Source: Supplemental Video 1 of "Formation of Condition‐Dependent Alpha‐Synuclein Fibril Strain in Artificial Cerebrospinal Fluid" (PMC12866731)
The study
The authors aggregate purified recombinant human alpha-synuclein in test solutions. They compare fibrils made in artificial cerebrospinal fluid (aCSF, which contains salts, calcium, magnesium, glucose, glutamine and human serum albumin) with fibrils made in plain phosphate buffer (PB), and examine their structure and behaviour.

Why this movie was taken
Fibrils formed in aCSF were adsorbed on APTES-functionalized mica, washed with aCSF, and imaged in liquid by high-speed atomic force microscopy (tapping mode). From the text, this movie is one of two taken in PB, which lacks albumin and the other aCSF components; Videos 3 and 4 are the controls. No cells and no fluorescent label: colour is the AFM signal, presumably height (brighter is higher). Single panel. Printed clock 0 to 160 s, 33 frames, so about 5 s apart; how long after the solution change 0 s falls is not stated. Scale bar 400 nm; field about 2 µm wide.

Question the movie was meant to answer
How do aCSF-formed fibrils already attached to a surface behave over time when the surrounding solution is PB?

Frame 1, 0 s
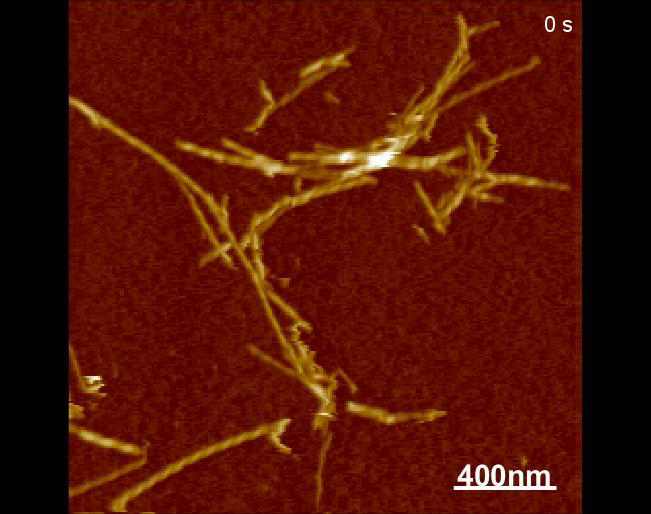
These are amyloid fibrils of recombinant human alpha-synuclein, with no cells and no motors: any change must come from the protein assembly, its surroundings or the scanning tip. In known alpha-synuclein fibrils, monomers stack as in-register beta-sheets to form protofilaments, which often pair, while the acidic C-terminal tails stay outside as a disordered, negatively charged coat. Those tails probably help hold the fibrils on the positively charged APTES surface. They also bind calcium, and cations can screen repulsion between neighbouring fibrils.

These fibrils grew in aCSF but now sit in PB, without calcium, magnesium or albumin. The movie asks whether they stay intact, or whether fibrils unbundle, fragment, shed subunits or detach.

At the clock's start, which may not be the start of PB exposure, most material is still fibrillar. Long, gently curved fibrils associate side by side and splay at their ends, and they stack highest at the central crossing, where height signal saturates. Thinner single strands and short pieces lie among them, but one frame cannot tell whether these are breakage products or were deposited that way. Jagged outlines on a few segments, such as in the lower bundle, suggest loosely held parts moving between scan lines, though tip forces could contribute.

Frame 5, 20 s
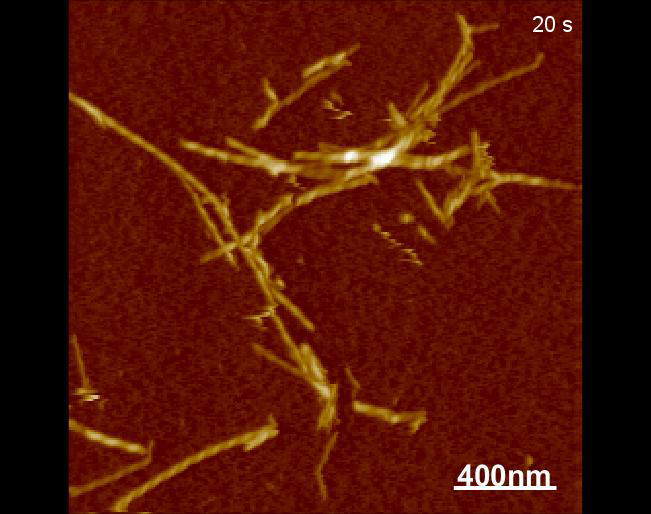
Over these 20 s the fibril network holds while its loosely anchored ends and short pieces move. The long fibrils and the central crossing keep their arrangement, so the cross-beta cores and most lateral contacts survive PB on this timescale, with no general thinning or loss.

The weak points are peripheral. A loose strand on the right-hand cluster swings over to touch the central bundle at 10 s. By 15 s that bridge is gone and jagged material lies on the bundle where it touched, so the strand may have been handed over. The ragged strand beside the lower bundle retracts or leaves, and a small piece then settles against the neighbouring fibril, possibly part of it. A mobile piece lying across the tip of the lower-left fibril at 0 s comes to lie back along it by 20 s, and the tail of the short lower fibril bends nearly double. Such sharp bending suggests a flexible joint between segments rather than a bent continuous core.

A jagged strand and a compact piece on bare surface at 20 s were absent before; they may be released material being re-adsorbed. Losing divalent cations could loosen contacts between fibrils, since calcium makes mature alpha-synuclein fibrils associate with each other (PMC5789889), but thermal motion and tip pushing could do the same, and this movie alone cannot separate them.

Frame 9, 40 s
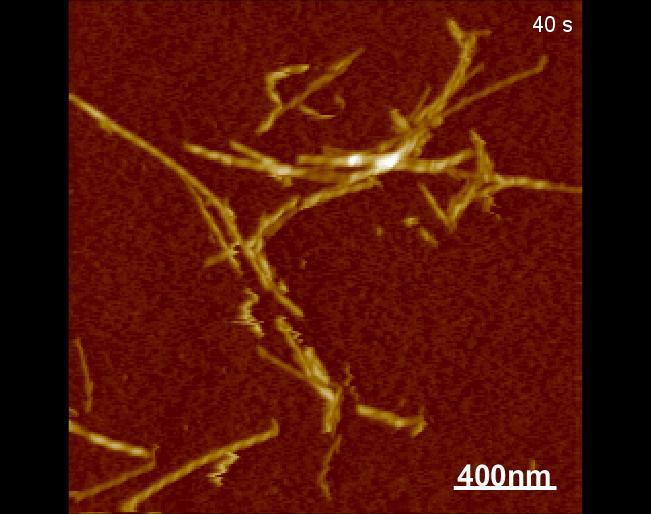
The assembly now comes apart at weak joints, while its core stays put. In the lower bundle, a thin strand bridging to the crossing above is continuous at 20 s, loosens by 30 s and is parted by 35 s. A gap and a blunt end remain, and a mobile ragged piece lies beside them. This is either fracture across a weak core or separation of two overlapping fibrils.

Side-bound pieces also peel away. One leaves the isolated upper fibril after 30 s and by 40 s forms a hook with a neighbouring short branch. The piece on the lower-left fibril slides back from the tip and stands off its side, leaving the tip thinner. The strand newly seen at 20 s is gone by 25 s except for a dot, so most of its surface contact was brief, while the compact piece near it stays.

The central stack barely changes, so whole-fibril dissolution looks unlikely. Weaker lateral binding in PB would fit, but tip forces could also contribute.

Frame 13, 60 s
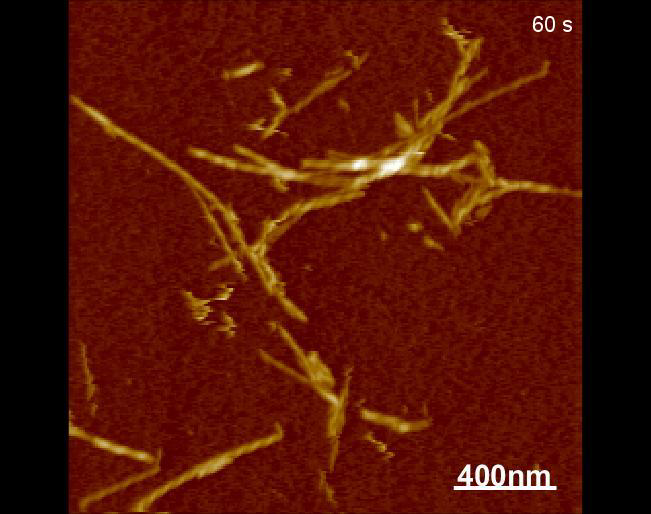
The assembly keeps fraying into shorter pieces, but loosening is partly reversible. The hook beside the isolated upper fibril becomes unstable at 45 s. By 50 s a short straight rod lies apart on the surface, where it stays, while a stub remains on the fibril. Its rigid shape fits a segment with an intact cross-beta core, parted at the bend, rather than dissolving protein.

The lower bundle's blunt end thins to a narrower strand by 50 s, probably losing a side-bound partner. The ragged piece nearby drifts away and appears as several parts by 60 s, though movement between scan lines could mimic breakage. A piece also leaves the tip of the short lower-right fibril and settles beneath it.

In contrast, the loose piece on the lower-left fibril lies back along it by 60 s. A gap in the arm below the central stack closes at 55 s while the arm's far end, which overlaps the stack, slips back by about 60 nm between 50 and 60 s. The arm segment probably slid lengthwise, giving up contact with the stack and gaining an end contact with its neighbour. Side and end associations therefore seem weak enough to exchange. The central stack still holds; tip forces remain a possible contributor.

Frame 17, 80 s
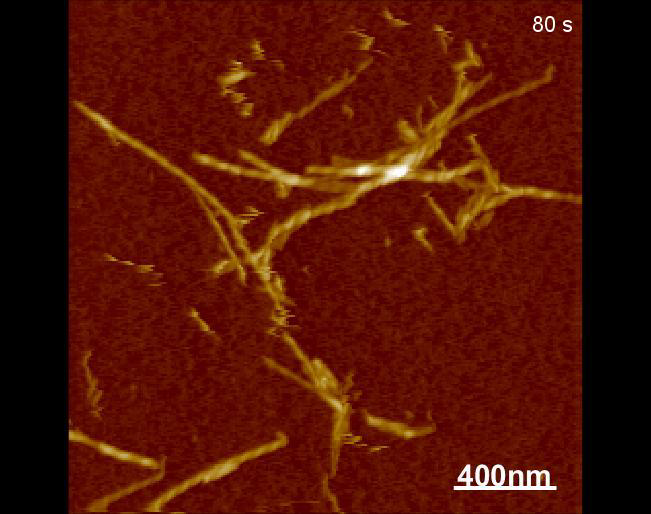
The fibrils are now breaking down mainly by shedding side-bound segments and losing their tips, while the central stack and long backbones persist. The upper arm of the central bundle frays first: a loose strand streams from its tip at 65 s, separates by 70 s, and by 80 s mobile pieces lie around a kinked, shortened end. At 75 s a side piece begins lifting off the long left fibril just above the lower crossing, leaving a thinner but unbroken strand. Below that crossing, the trunk stays straight until 75 s, then its end becomes jagged by 80 s, so its anchorage has failed.

The isolated upper fibril loses its side stub by 70 s. Mobile strands then lie between the fibril and the free rod, and by 80 s ragged material gathers beside the rod, so the stub probably came off and was caught there. The fibril's own lower end also thickens by 70 s, perhaps by capturing part of the stub or another loose piece. The strand left of the crossing lengthens at 70 s, then shortens, like transient capture of a loose piece.

Fragments stay rod-like or ragged rather than fading in place, which favours failing contacts or weak joints over dissolution. PB-weakened contacts and tip forces both remain possible.

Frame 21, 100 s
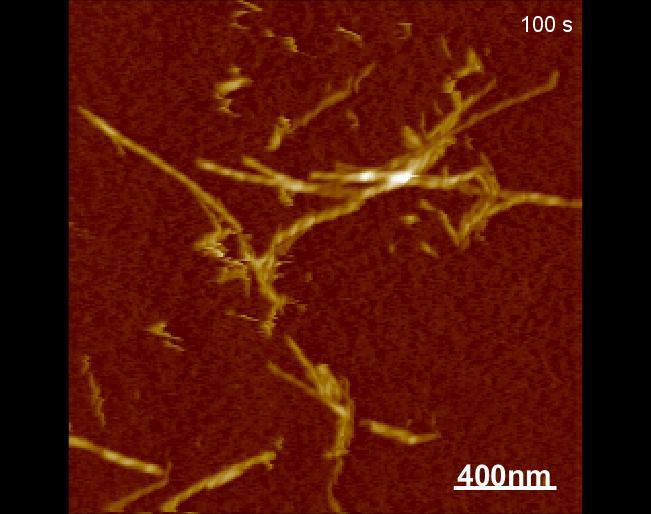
The assembly is now failing at its joints, in the backbones as well as the side pieces. At the lower crossing, the thinner of the two parallel strands of the long left fibril loses its straight path by 90 s. Its lower part bunches into a mobile, ragged piece beside the junction, while the thicker strand still reaches the crossing by a thin, unsteady stretch. The trunk below, parted from the lower bundle earlier and loose since 80 s, swings its end onto the bundle's free strand at 85 s, stays at or near it through 95 s, and is clear of it again by 100 s. This renewed contact is too weak to last.

The isolated upper fibril loosens at both ends: its thick lower end tilts out of line, and its upper tip shifts sideways as a thin strand. This suggests several segments joined weakly, probably with intact cores. The lower-left fibril also frays at its tip.

Beside the right cluster, pieces that are moving at 90 s settle as short fragments by 95 s, so the surface still recaptures released material. The central stack persists, perhaps because many contacts share the load. Scanning forces could still help break exposed joints.

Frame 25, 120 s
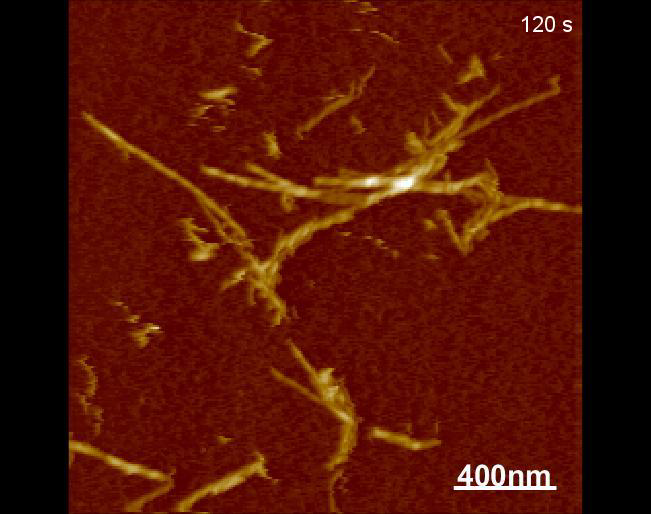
Weak joints that loosened earlier now give way completely, leaving short rods beside shorter fibrils. The isolated upper fibril's tilted lower end has only a ragged link by 105 s and is free by 110 s. It then pivots on the surface without obvious shrinking, while the parent strand stays straight. This supports segments with intact cross-beta cores parting at a weak joint.

The piece below the long left fibril stays tethered to its thinner strand through 115 s, then lies apart at 120 s, where that strand again runs close to its thicker partner. Above the central bundle, the kinked tip is parted from the arm by 105 s and remains nearby as a compact clump. The trunk below the crossing loses its ragged tail, widening its gap from the lower bundle. The lower-left fibril is now about 100 nm shorter at its tip than at 90 s; a strand streams from that tip at 110 s and leaves a small piece on the surface.

Recapture by the surface is only temporary: fragments that settled below the right cluster become mobile at 115 s, and at least one has left its place by 120 s. The central stack keeps its outline, though its mean signal is about a tenth lower than at 40 s. PB-weakened contacts and tip pushing both remain plausible.

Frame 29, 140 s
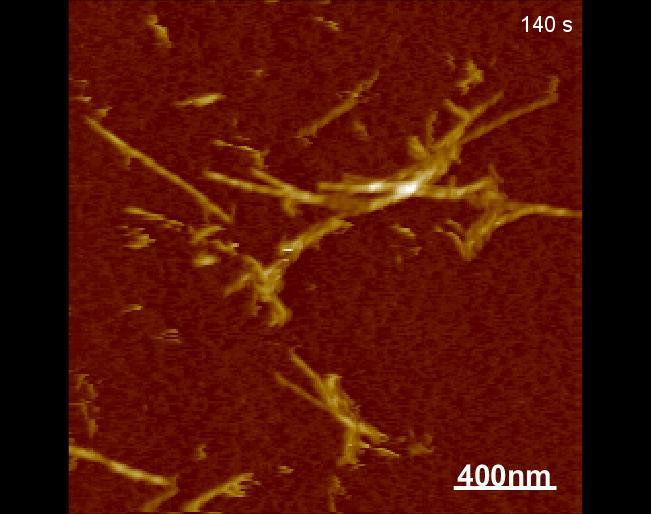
The contacts that join the network are now failing, so it is separating into shorter, largely straight units. The long left fibril loosens just above the lower crossing by 125 s. By 130 s its lower end has parted, leaving a short rod in the gap, and this rod becomes ragged pieces by 140 s. The parent strand stays straight and anchored, so it probably broke at a weak joint while its cross-beta core survived.

The arm rising from the crossing draws back from the central stack, and from 125 s only a low, thin link joins them, with about half the signal it had before. This failure is at the arm's overlap with the stack. The joint within the arm, where a gap closed at 55 s, stays continuous, so that end contact proved stronger than the side contact. The stack itself holds its outline. On the right cluster, the V-shaped limb that was single at 135 s has split into two strands by 140 s.

Recapture also continues: the short lower-right fibril touches the lower bundle at about 125 s and appears joined by 135 s, but its outer end is a ragged piece by 140 s. The rod freed from the isolated upper fibril becomes a thin, mobile strand, so released segments can fray further. Weakened contacts in PB and tip forces remain inseparable here.

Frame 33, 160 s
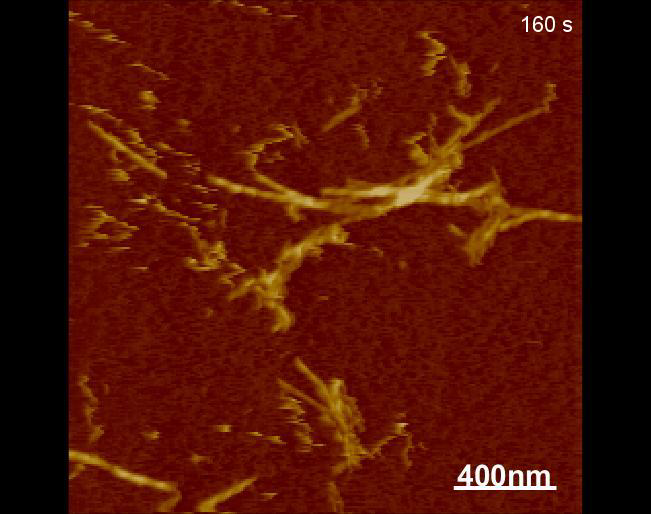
The breakdown now reaches a backbone that had looked secure. The straight part of the long left fibril falls from about 700 nm at 140 s to about 520 nm at 145 s and about 350 nm at 150 s. In place of the lost half, wavering strands reach the lower crossing, then shift and break up by 160 s. The lost half did not stay a rigid rod, so it may have split into thin, flexible filaments, although motion between scan lines exaggerates waviness.

Fraying also spreads elsewhere. At 145 s a mobile strand spans from the tip of the arm to the right cluster, whose V-shaped limb has just lost a strand, so either may be its source. It curls beside the stack by 150 s and is mostly gone by 160 s. The clump above the central bundle opens into two ragged parts, the short fibril joined to the lower bundle is lost by 145 s, and mobile pieces surround that bundle from 150 s.

The central stack keeps its outline, but its signal has been slipping since about 60 s, and several single fibrils dim too. That could be loss of upper strands or a drift in imaging conditions. The abrupt flattening of its peak in the last frame is clipping of the height display. Over 160 s, surface-bound fibrils progressively unbundle and fragment in PB, though this movie cannot separate solution effects from tip forces.

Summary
Alpha-synuclein fibrils grown in aCSF are probably cross-beta strands held together side by side and end to end by weaker contacts. On the surface in PB, those contacts fail progressively. At 0 s the fibrils form a nearly continuous network around a central stack. Loose ends move first. By 35 s the strand linking the lower bundle to the crossing parts, and by 50 s a short rod has left the isolated upper fibril. From 65 to 80 s, side pieces and tips are shed. Backbone joints follow: the trunk touches the lower bundle again at 85 s but is clear of it by 100 s, the upper fibril's end comes free by 110 s, and by 125 s the arm keeps only a faint link to the central stack. By 150 s the long left fibril keeps only about half its length as a straight stub, the rest becoming wavering strands. Some released pieces rebind briefly. Separate pieces rise from about 12 to about 50, partly inflated by motion between scan lines, while covered area falls only about 8% by 155 s. This fits fragmentation better than dissolution. The central stack keeps its outline, but its recorded signal falls by about a quarter by 155 s, and several single fibrils dim too, so some thinning, or drift in imaging, cannot be excluded.

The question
The fibrils here do not stay intact in PB: over 160 s they unbundle, shorten and fragment, while the outline of the central stack survives. Comparing 0, 40, 80, 120 and 160 s shows this clearly, with the long left fibril at 140 to 150 s the most striking case. It answers only partly why. PB lacks calcium, magnesium, albumin and the other aCSF components, and calcium is known to draw alpha-synuclein fibrils together (PMC5789889), so lost stabilisation is plausible. The companion movies qualify this. About 74% of the starting footprint remains in place here at 160 s, against 98 to 99% in the controls (Videos 3 and 4), which still keep 93 to 98% at 935 and 560 s. That supports a solution effect, but their field is only about 0.8 µm wide, so the tip moved differently. The other PB movie (Video 2), at the same scale and frame interval, keeps about 97% at 160 s and 94% at 650 s, although its tall parts also lower. Rapid breakup is therefore not seen in every PB field; tip force, anchoring or time in PB may decide it. The start of PB exposure is unknown, so these times are not absolute rates.

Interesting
1. Stability differs within one field and between PB fields: the central stack holds while thin strands fail, and Video 2 barely breaks up. Shared contacts, different fibril polymorphs, surface anchoring or tip force could explain this. The difference is clear, its cause uncertain. Test: relate survival to height and bundle size across many fields, varying tip force and time in PB.

2. Fibrils part at discrete sites, often leaving straight remnants, whereas the long left fibril's lost half becomes wavy strands. Fibrils may contain segments joined at weak junctions, and some may split into protofilaments. Confidence is moderate for junctions, low for splitting, since scan motion mimics waviness. Test: faster imaging with calibrated heights, plus cryo-EM before and after PB exposure.

3. Contacts can re-form, some briefly and some lastingly. The short fibril that joins the lower bundle at 135 s is ragged by 140 s, but the gap in the arm that closes at 55 s stays closed to the end. Fragments may stay sticky and could seed new growth. Rebinding is fairly certain, seeding a guess. Test: collect fragments for seeding assays with monomer, and restore calcium, magnesium or albumin singly to see which preserves contacts.

